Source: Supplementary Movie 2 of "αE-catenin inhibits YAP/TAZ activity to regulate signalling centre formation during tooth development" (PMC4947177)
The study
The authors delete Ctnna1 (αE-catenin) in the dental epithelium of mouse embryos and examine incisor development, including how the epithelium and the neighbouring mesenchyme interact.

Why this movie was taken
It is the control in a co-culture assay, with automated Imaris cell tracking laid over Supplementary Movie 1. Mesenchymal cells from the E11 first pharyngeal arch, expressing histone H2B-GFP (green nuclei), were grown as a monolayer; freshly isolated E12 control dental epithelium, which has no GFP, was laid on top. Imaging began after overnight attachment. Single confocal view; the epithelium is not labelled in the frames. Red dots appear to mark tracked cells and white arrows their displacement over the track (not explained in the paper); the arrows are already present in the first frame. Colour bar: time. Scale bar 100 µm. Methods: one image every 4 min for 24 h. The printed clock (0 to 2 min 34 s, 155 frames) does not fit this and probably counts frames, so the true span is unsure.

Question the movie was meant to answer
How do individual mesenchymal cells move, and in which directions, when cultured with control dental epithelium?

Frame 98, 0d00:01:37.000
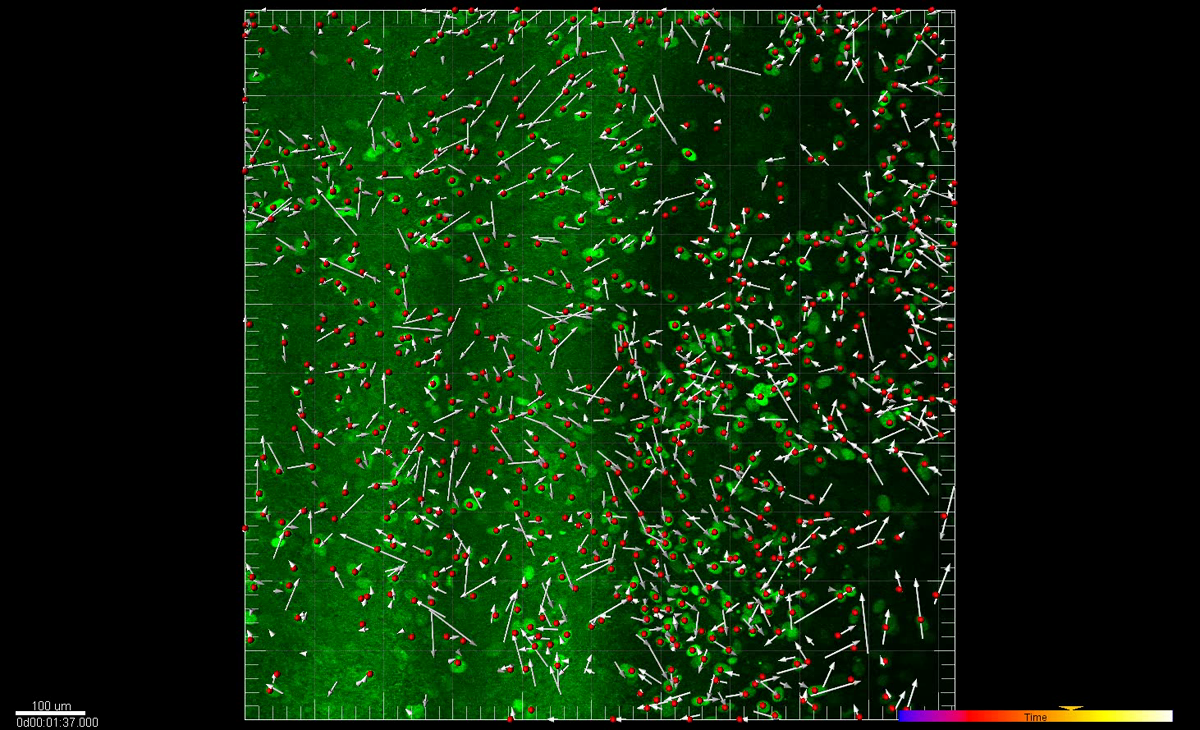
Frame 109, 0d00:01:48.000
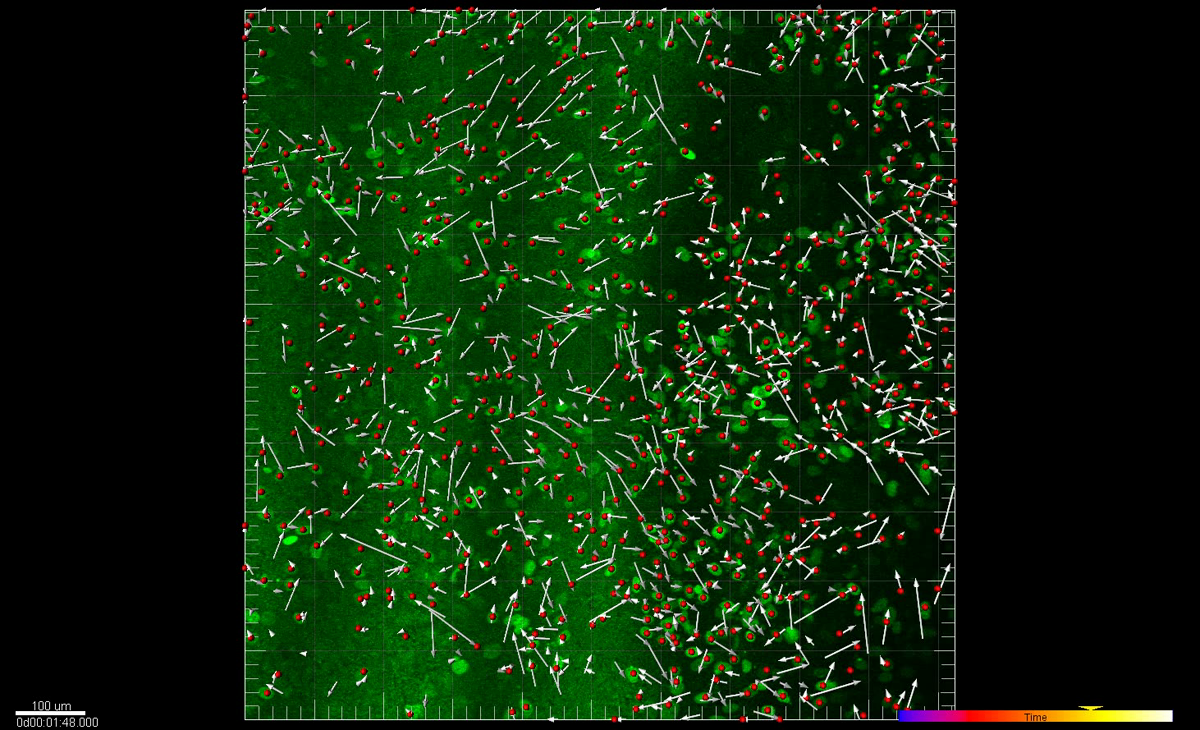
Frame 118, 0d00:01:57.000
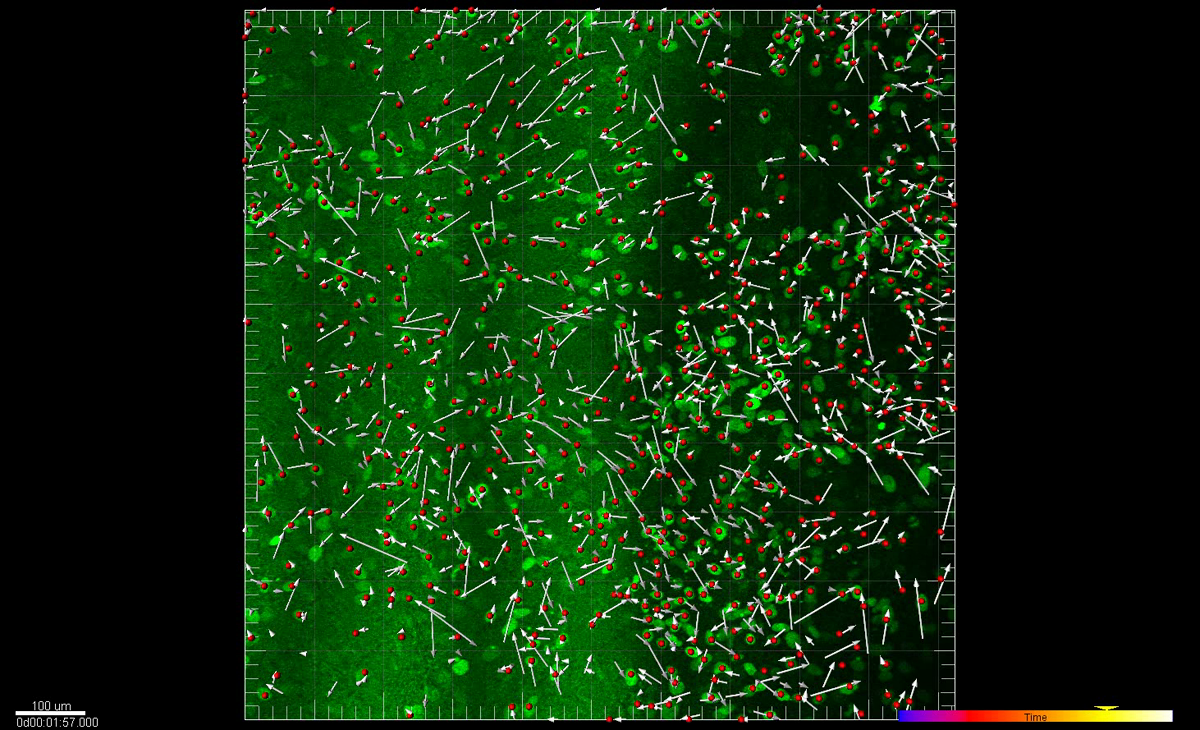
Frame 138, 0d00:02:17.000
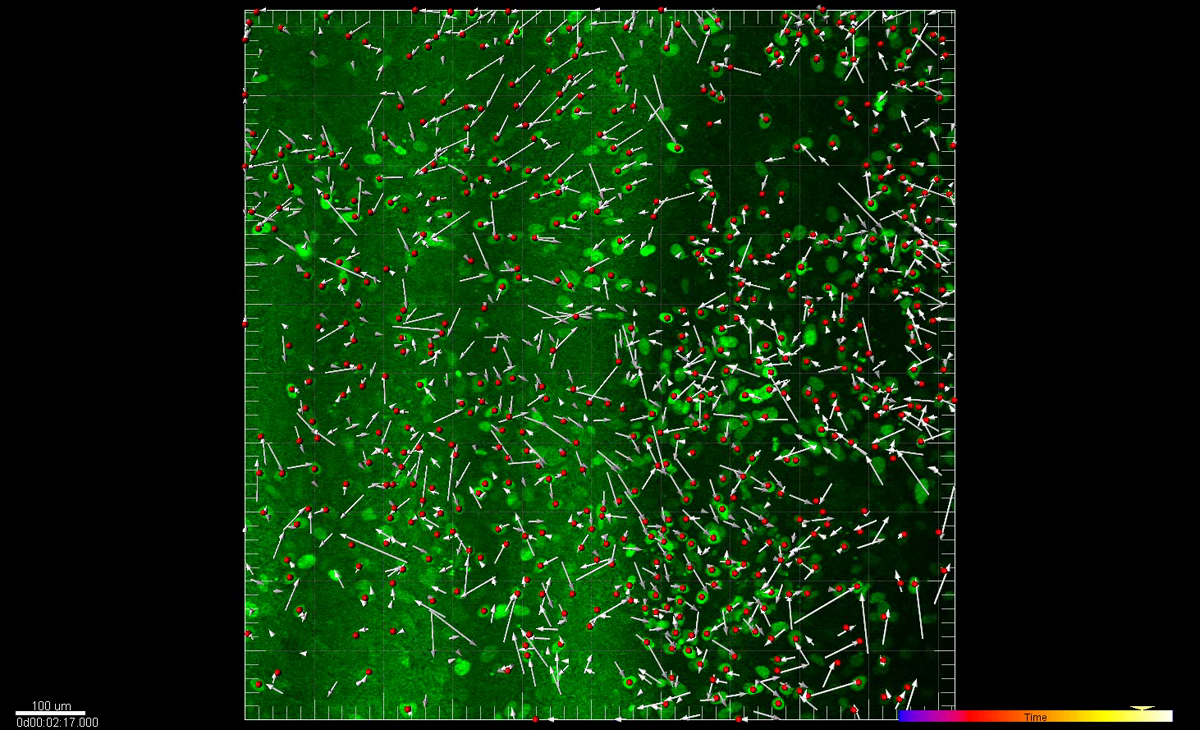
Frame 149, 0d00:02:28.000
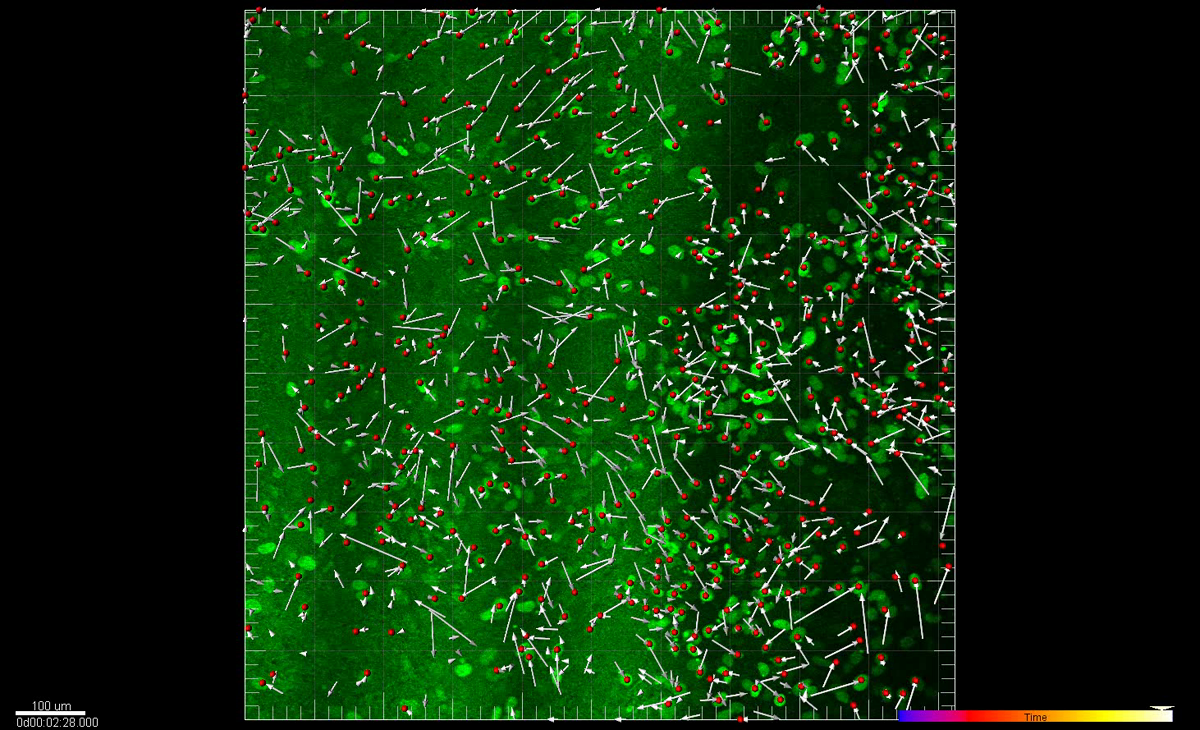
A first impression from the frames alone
One small-nucleus cell shuttles back and forth in fast bursts among almost stationary mesenchyme. Seen: a compact, bright, smooth nucleus moves inward nearly 50 µm, pauses, backs off, moves in again, passes a broad nucleus, then crosses back out and leaves near 2:30. Nearby nuclei barely shift. At about 9 min per frame the bursts are roughly 1-4 µm/min, against 0.2-0.4 µm/min for the quicker ordinary cells. Inference: repeated reversals beside still neighbours argue against steady flow or stage drift. They fit a different, amoeboid-like motile cell (for example an arch-derived macrophage) or a mesenchymal cell with weak, intermittent adhesion. The background mentions no second motility class in this monolayer.

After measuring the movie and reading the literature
Fast shuttling cell among nearly still neighbours
In a layer of mouse jaw-arch cells under tooth epithelium, one cell runs back and forth five to seven times faster than most of its neighbours; a few other fast cells are present, including in the one mutant culture examined, and what kind of cell it is cannot be told from a nuclear label alone.

What this movie cannot test comes first: there is one plane and only a nuclear label, so cell type, layer position and cause are open. No epithelium-free movie exists here.

A layer of embryonic jaw-arch cells lies under tooth epithelium, and most nuclei creep. At the lower left one does not. In the overlay-free copy of the field it enters near frame 94, runs inward, backs off, runs in again, passes across a broad nucleus, turns, and returns to the border by about frame 150. Its hand-seeded median step is 8.1 µm per frame. Like for like, its automated fragment, at 6.5, ranks first of 1,035 tracks, against a layer median of 1.3. Seven of eight neighbours step 0.9-1.4 µm; the eighth steps 3.0 and travels. Drift is about 0.7 µm per frame and no frames repeat. The motion is real.

Two parts of the description fail. The nucleus is not small: 185 µm2, the 39th percentile of the layer and the 24th on the left side, though it is unusually bright. And it is not the only fast cell: tracks at 5.8 and 4.9 µm per frame work the same border earlier, although these could be the same cell returning. In the one mutant culture opened, two confined nuclei also move fast. They are smaller and one is lobed, so this is a loose match, and it cannot show whether epithelium matters.

What is it? At 0.9 or 2.0 µm/min, depending on an unresolved frame interval, it fits a macrophage in culture (about 1 µm/min), and macrophages reach the embryo and dental mesenchyme around this age. Brightness does not exclude that. Its ordinary nuclear size leads me to favour, at 55%, a loosely attached mesenchymal or endothelial cell. A post-mitotic run fits less well, since this cell reverses and stays fast for about 55 frames. Its nucleus lies along its path in 14 of 16 moves, as in crawling, but I measured no control cells.

The passages found in the source paper, Fig. 5 and the supplement give averages of direction and efficiency and do not mention such a cell. Imaris marked this nucleus in 1 of 26 sampled frames, against 81% for long tracks chosen partly for being trackable. That concerns one cell; any effect on the published averages is unknown.

The nearest paper I opened describes rare fast explorers in liver cultures. What is left as new is one example in another tissue. This is clear but ordinary; macrophage and endothelial stains with a membrane label would settle it.

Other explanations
1. Arch-derived embryonic macrophage, about 30%. For: macrophage precursors reach the embryo, peaking around E10.5, and macrophages are seen at the edge of dental mesenchyme from E12.5; cultured liver macrophages average ~1 µm/min with peaks of 9-13, matching 0.9-2.0; the nucleus is bright. Against: 185 µm2 is ordinary for this layer, while I expect a macrophage nucleus to be more compact (general knowledge, not measured here). The smaller lobed nucleus in Movie 3 suits a macrophage better. Test needed: F4/80 or CSF1R label; cannot be run.
2. Newly divided mesenchymal cell, about 10%. For: fast for 3 h after division in embryonic skin. Against: about 55 frames (3.7-8.5 h) with reversals. Its division history is unseen because it enters from outside; at 4 min/frame the excess over 3 h is small.
3. Detached cell or local flow, about 4%. Against: still neighbours, low drift, axis along motion (no control).
4. Identity swap, about 1% for the whole pattern. Against: followed by eye; frames 99-103 and 132-135 are the doubtful ones.

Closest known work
Nearest: PMC13511627 (opened, passages): rare, very motile telocyte-like cells explore primary liver cultures, beside macrophages at ~1 µm/min. Same: a rare fast explorer among still cells. Differs: liver, tiny cells, mean 6-12 µm/min. Left as new: only one example in a first-arch culture.
PMC10553821 (opened, passages): newly divided mesenchymal cells in embryonic skin migrate fast for 3 h. Same: fast and slow states of H2B-GFP mesenchyme. Differs: tied to mitosis and persistent.
PMC13379590 (opened, passages): macrophages at the edge of dental mesenchyme from E12.5. Differs: stained tissue, not this culture.
PMC5758709 (opened, passages): yolk-sac macrophage precursors enter the embryo, peaking around E10.5. Differs: speeds are in blood flow.
PMC6107334 (opened, passages): directed fibroblast migration into hair condensates. Differs: no shuttling cell in the passages read.
PMC6447157 (not opened; search result): heterogeneity within stromal colonies.

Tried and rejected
Drift, spliced frames: rejected. Small nucleus: rejected. Uniqueness: rejected. Counting a fast class from automated tracks: rejected, because most top-ranked windows were merged nuclei or border ticks. Dating the frame interval from one mitosis: inconclusive. Scripts in checks returned nothing; rerun in parts as checks.

